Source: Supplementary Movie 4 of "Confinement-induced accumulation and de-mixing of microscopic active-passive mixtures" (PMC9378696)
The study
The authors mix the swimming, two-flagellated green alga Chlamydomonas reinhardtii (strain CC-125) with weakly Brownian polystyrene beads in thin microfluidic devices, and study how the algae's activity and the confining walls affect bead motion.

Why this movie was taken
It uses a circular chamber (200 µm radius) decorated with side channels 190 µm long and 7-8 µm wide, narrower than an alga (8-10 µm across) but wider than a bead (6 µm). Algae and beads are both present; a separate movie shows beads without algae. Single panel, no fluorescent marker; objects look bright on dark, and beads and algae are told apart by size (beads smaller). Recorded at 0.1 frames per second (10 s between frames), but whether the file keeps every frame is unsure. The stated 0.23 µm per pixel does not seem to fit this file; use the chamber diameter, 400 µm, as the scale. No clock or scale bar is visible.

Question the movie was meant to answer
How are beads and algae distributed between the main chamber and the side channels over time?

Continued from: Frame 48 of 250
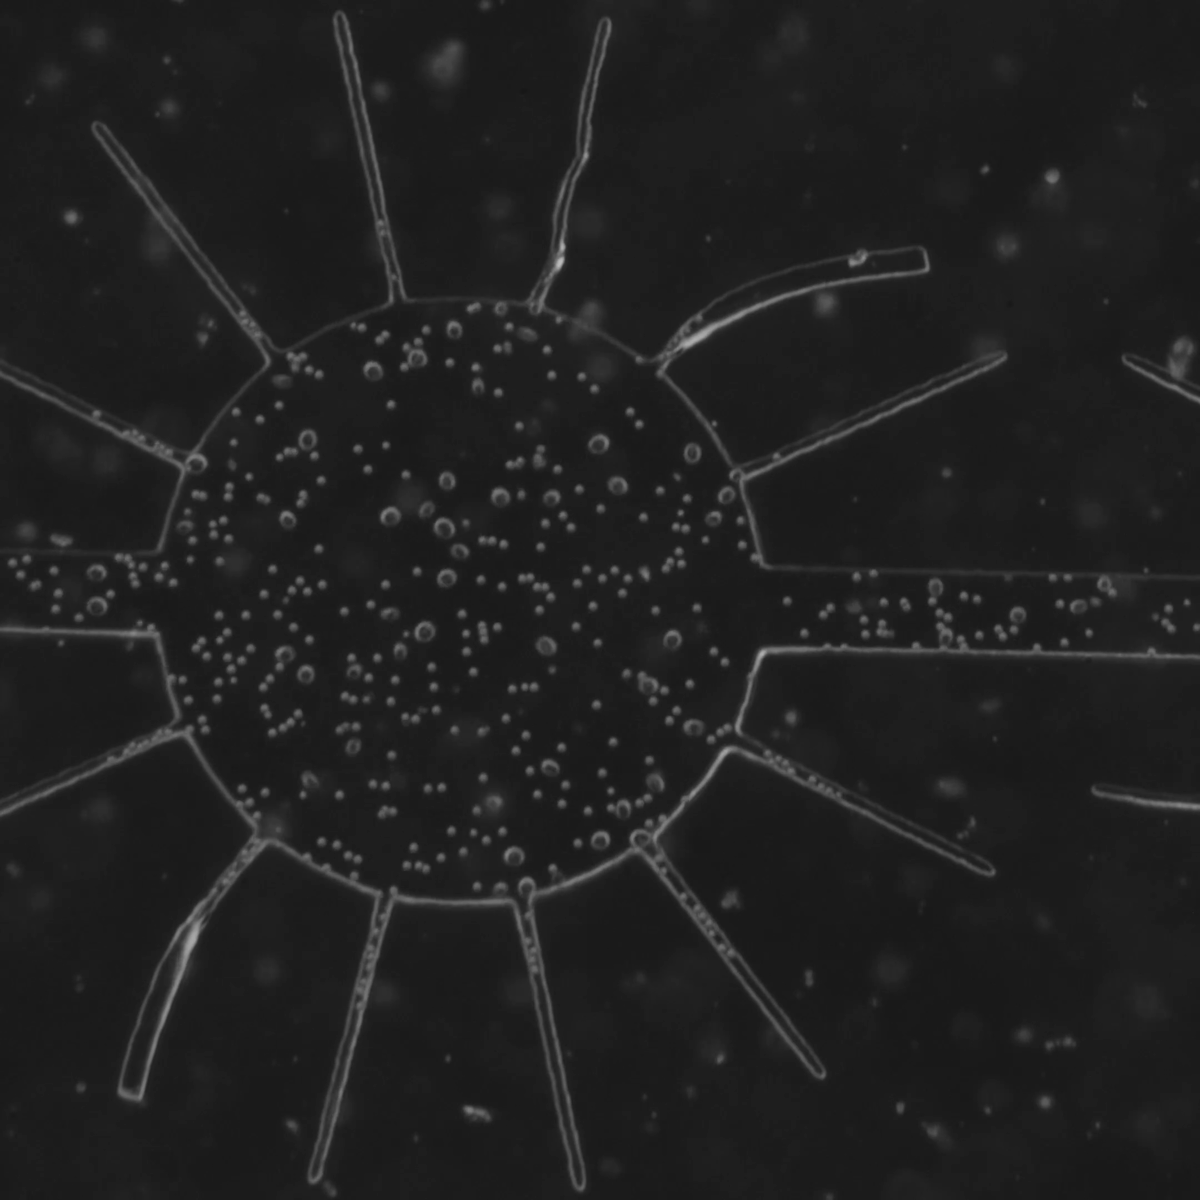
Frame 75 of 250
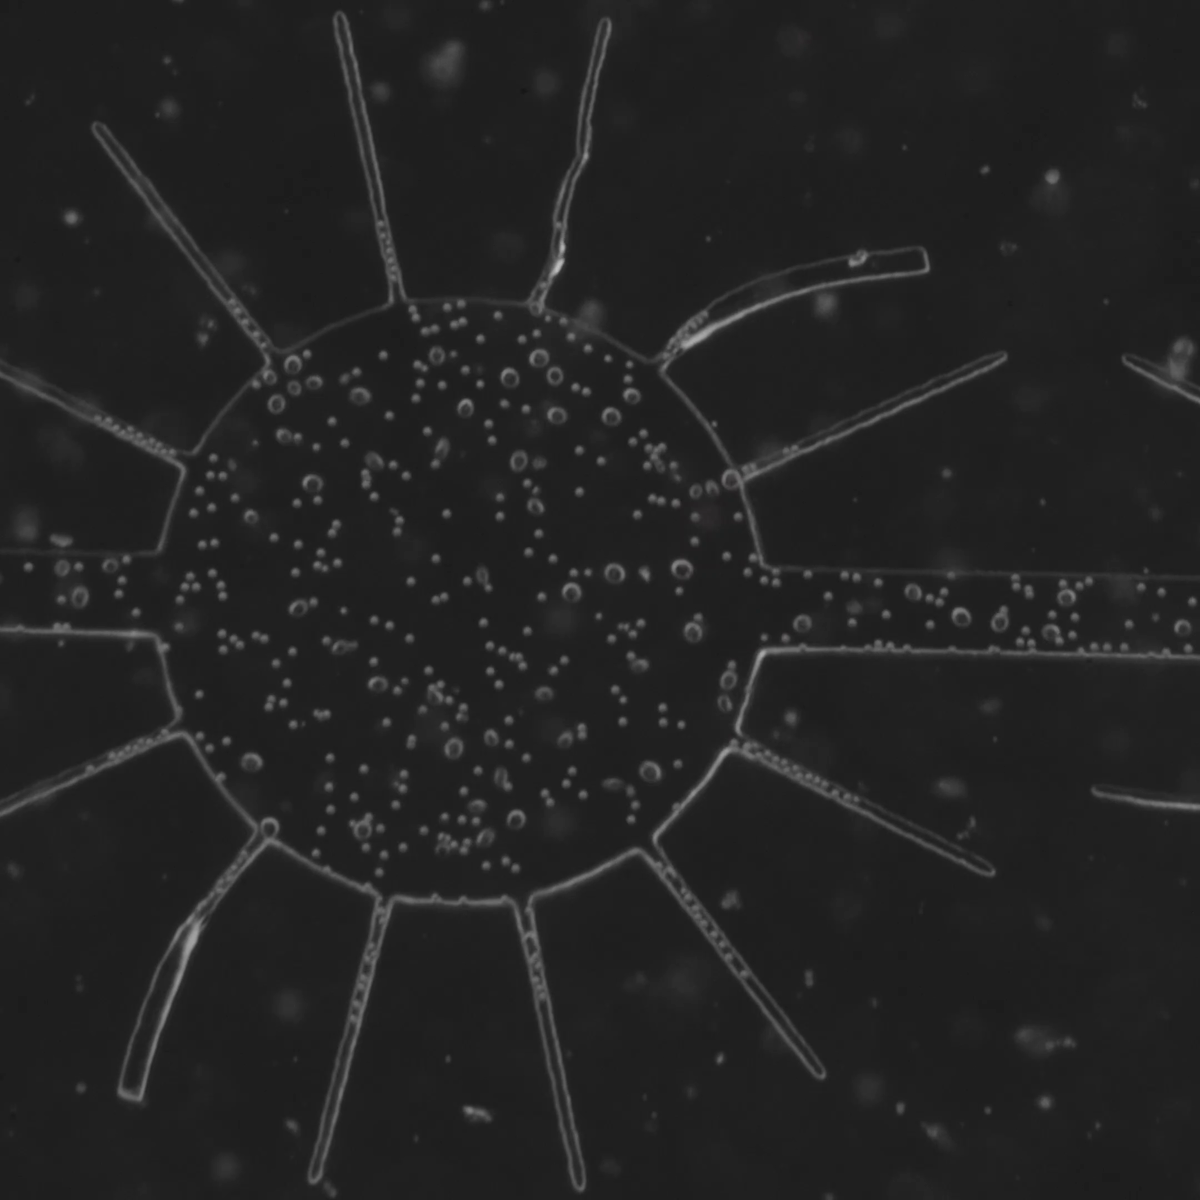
An alga has now done what its size should forbid: it has squeezed into a side channel. By the end of the interval an elongated body with the same bright rim as the algae fills the width of the right-hand bottom channel about 30 µm inside, with beads ahead of it. Over the last few frames, about 40 s, the front of that file moves about 10 µm deeper, so the cell is probably pushing fluid and beads before it. The size filter is therefore leaky. Chlamydomonas cells vary in size through their growth and division cycle, so this may be a small or deformed one.

Other files lengthen more quietly. The front below the left access channel and the one in the second channel above it each reach roughly 10-15 µm deeper. Above the left access channel the lead bead advanced, then fell back to where it began, while newcomers closed the gaps behind it.

The lodged lower right alga stayed for most of this interval, then left. The file behind it moved about 15 µm deeper, much of that while the mouth was still covered, so beads already inside can travel without new ones entering. Its departure did not empty the file. A new alga settles late at the lower left mouth and stays to the end of the interval. Another ends at the mouth above the right access channel. The remaining beads are still being mixed.

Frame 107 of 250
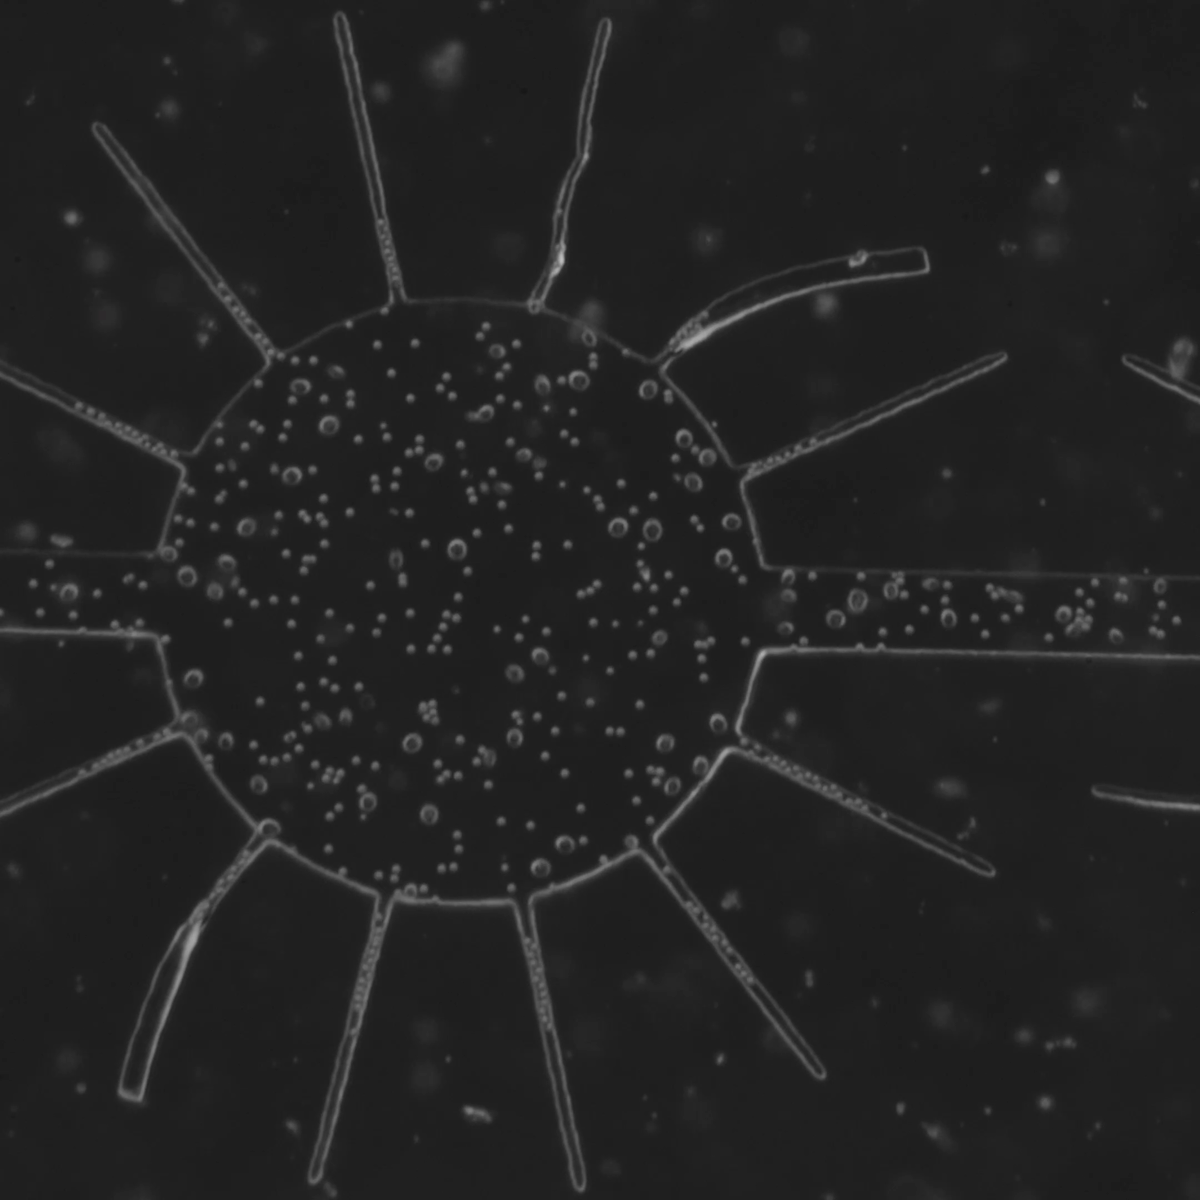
The beads keep moving inward, and algae are probably now helping from inside as well as at the mouths. The cell wedged in the right-hand bottom channel stays about 30 µm deep for the first minute while the beads ahead of it spread inward, and the front ends about 20 µm deeper. A similar bright-rimmed, elongated body then appears 20-30 µm inside the lower right channel that the lodged alga had vacated, shifts back and forth, and is gone before the end. Neither cell travels far, so the narrow channels still hold algae back.

Fronts above the left access channel and in the next channel up are about 15 µm deeper, and the one below the right access channel about 20 µm. Free diffusion would typically give 6-7 µm if every frame was kept, and in either direction. Below the right access channel the lead bead ran up to 20 µm ahead of its nearest neighbour, and lead beads move in small steps without sudden jumps. A chain of touching beads relaying shoves is therefore not the whole explanation; a weak inward flow or crowding behind the front could add to it.

Above the right access channel, after its visiting alga left, a file of several beads now extends well inside. At the lower left mouth one alga is present throughout, so it is probably lodged. Other files advanced less, but none clearly emptied.

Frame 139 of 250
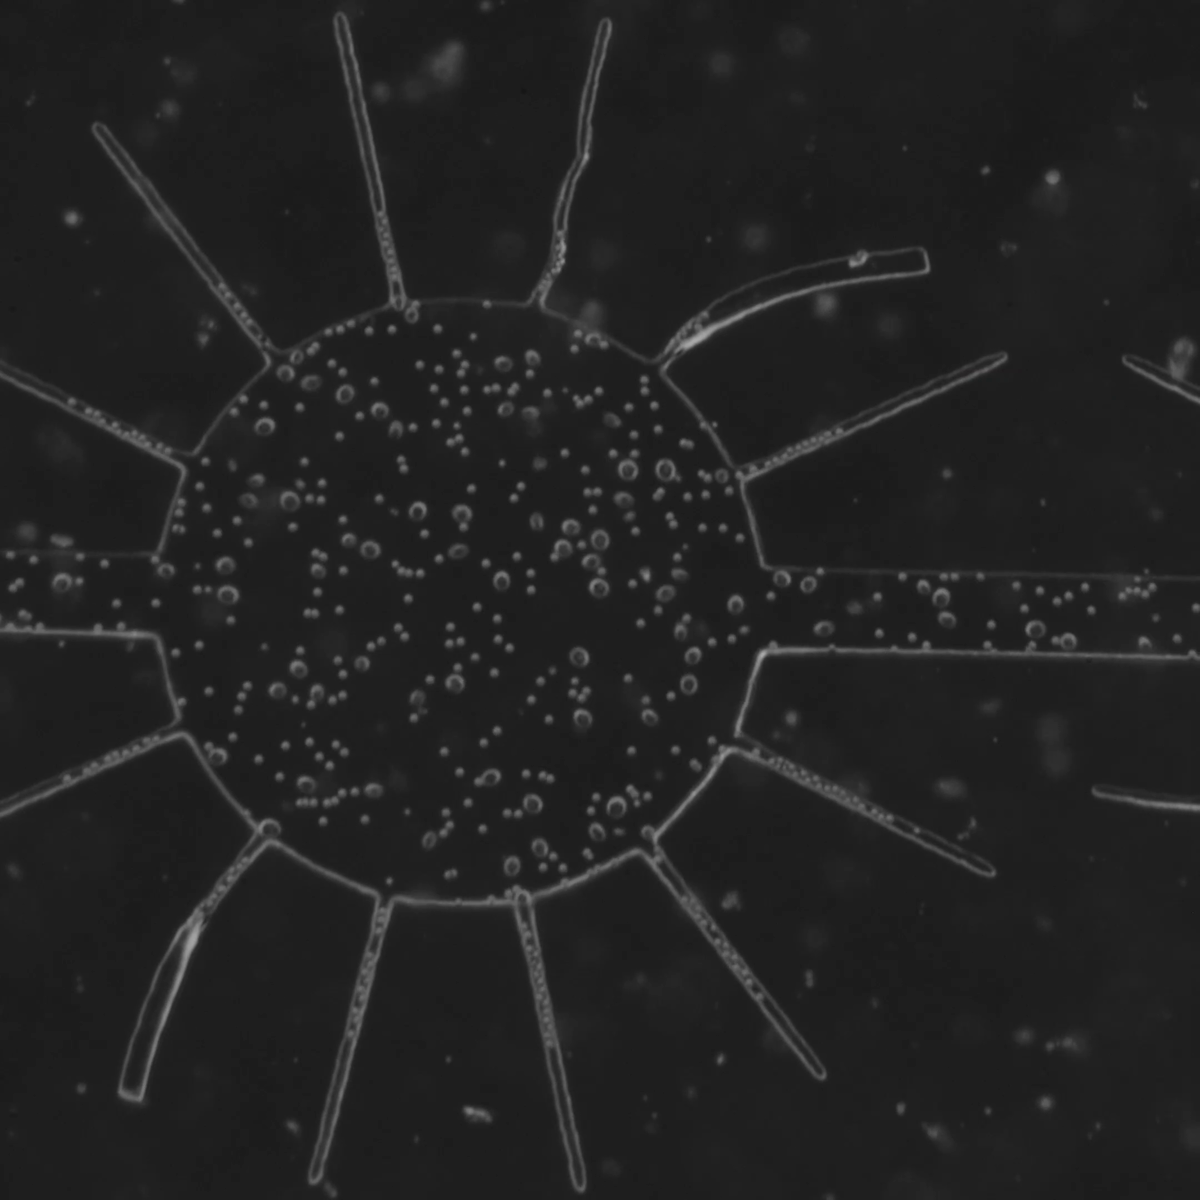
Beads continue to load the channels, and the fullest files on the right still advance. The lead bead below the right access channel sits about 20 µm deeper and again runs well ahead of its neighbours, so no touching bead is pushing it. The file above that channel has lengthened by a similar amount. Undirected diffusion would give about 7 µm if every frame was kept. The lower left file below the access channel, the right-hand bottom file and the lower right file gain about 10-13 µm. The lower left-of-centre file has nearly stopped, although its mouth is open, and upper left fronts barely move. Loading therefore remains uneven, probably because mouth visits are irregular and channel widths differ slightly.

The alga at the lower left mouth keeps its position throughout and is clearly lodged. Beads and several algae crowd the chamber near it for part of the interval, then disperse, while the file behind it hardly changes. Local abundance thus cannot load a blocked channel. The dispersal shows that the swimmers still erase crowding in the open chamber, while the narrow channels keep their beads. Chamber depletion remains unclear by eye.

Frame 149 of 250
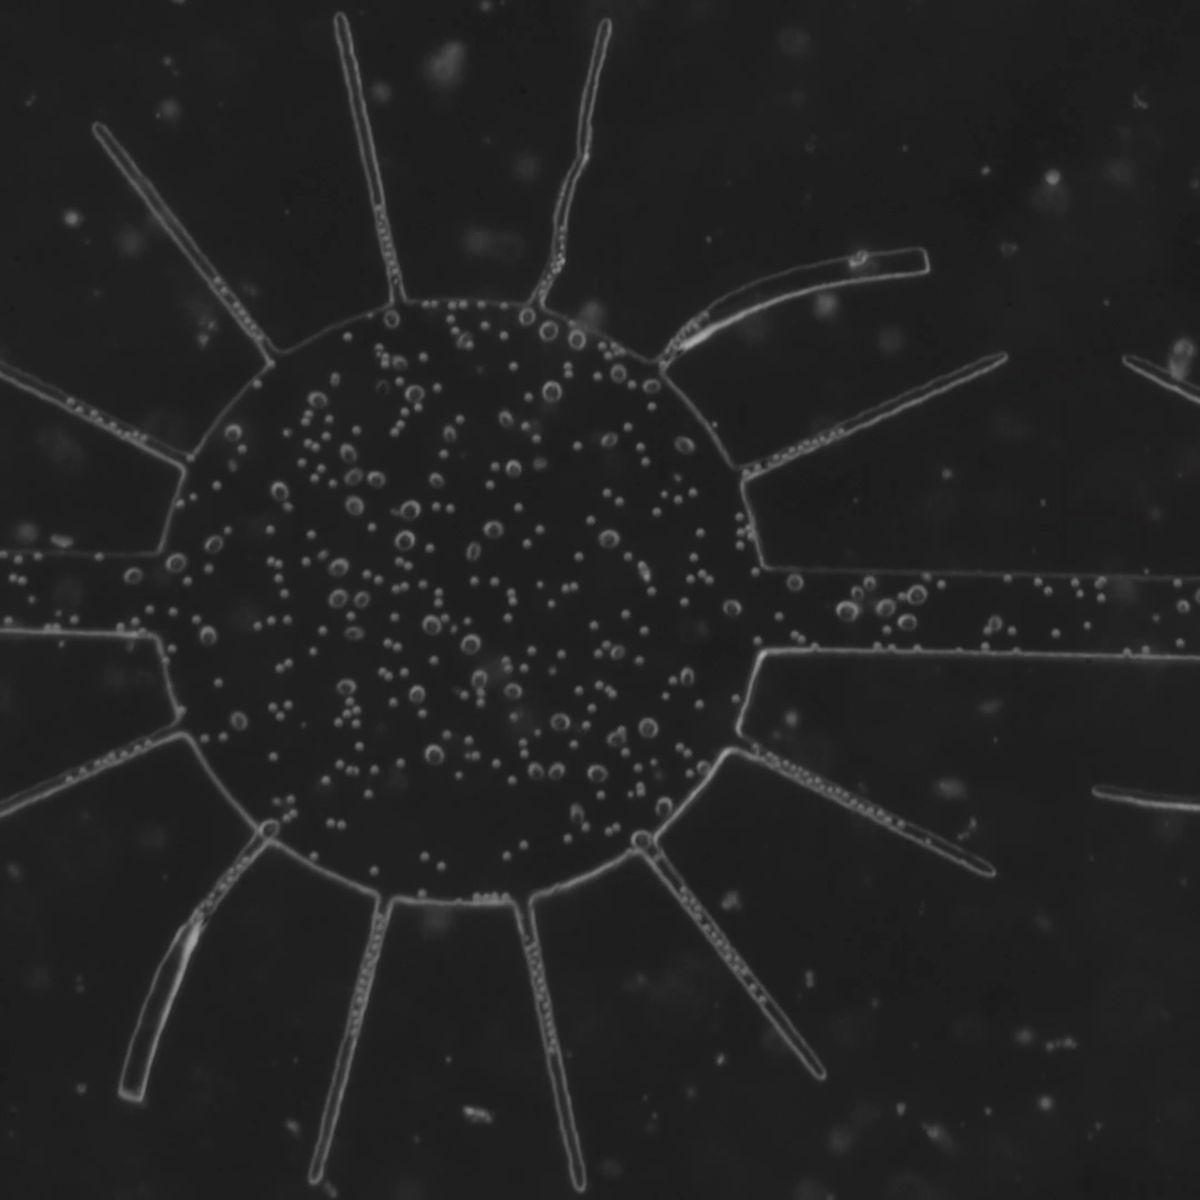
The swimmers keep remixing the open chamber much faster than they load the channels, and a second alga is now covering a mouth. In the lower right channel that earlier visitors vacated, the mouth is clear early in the interval; an alga then appears and stays for the rest of it, a little over a minute. Whether it is wedged, adhering or simply still swimming inward cannot be told. The lead bead behind it has hardly moved, so its arrival did not shove this loosely filled file forward.

At the lower left mouth the first plug persists, even as beads and algae crowd beside it and disperse again, leaving a sparse band along the chamber's bottom. Such patches probably reflect chance encounters and collective stirring, although a brief bulk flow is possible.

The front below the right access channel sits perhaps 10 µm deeper, and the upper file left of centre advances slightly. Most others hold still and none clearly empties, consistent with slow, uneven loading and slow escape.

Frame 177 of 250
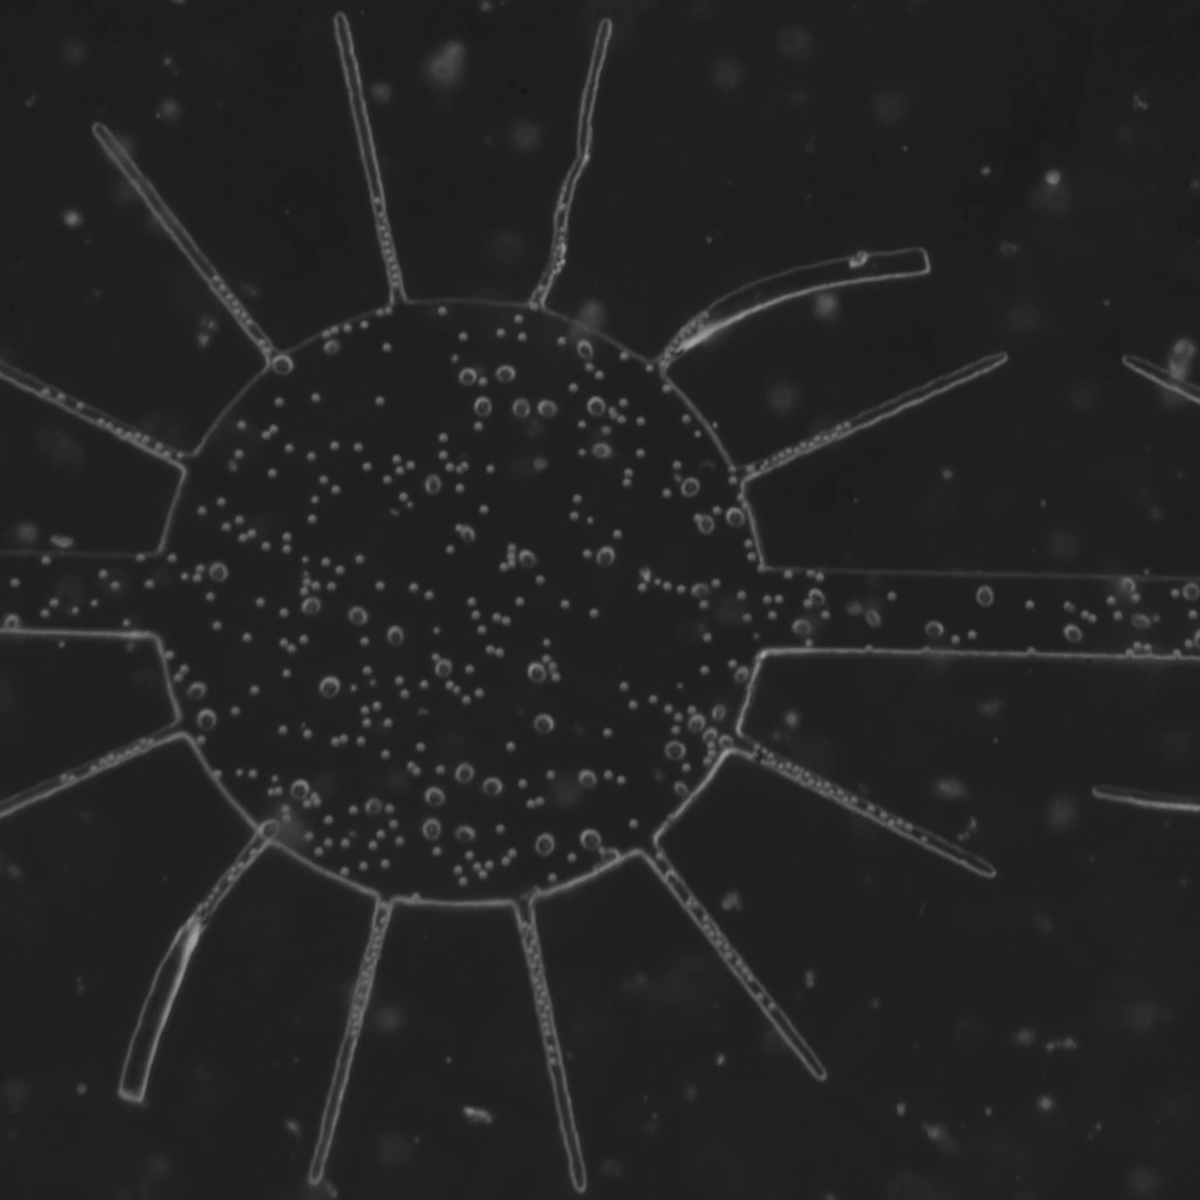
Another alga has probably squeezed into a side channel. The cell covering the lower right mouth leaves after about four minutes in place. Soon afterwards an elongated, bright-rimmed body appears 20-30 µm inside the same channel, with beads before and behind it, and it is still there at the end. It is probably a small or deformed alga, and beads near it are rearranged while the deepest ones do not move.

Some deep beads have in fact stopped moving almost completely, with less jitter than Brownian motion should give: the lead bead in that channel, the front of the lower left-of-centre file and, by the end, the packed front below the right access channel. They have probably stuck to, or jammed between, the walls, which would help retain them and block those behind.

Above the left access channel the lead bead is still free and sits roughly 15 µm deeper, beyond the 7 µm or so expected from diffusion if every frame was kept. In the second channel above it newcomers fill gaps while the front barely moves; an alga now sits at that mouth. No file clearly empties.

The lower left alga remains lodged, and beads crowd beside it in many frames. Its flagella, if still beating, might draw fluid and beads toward it, though the curved wall or chance could also explain the crowd. The file behind it shifts only slightly, so the blockage holds.

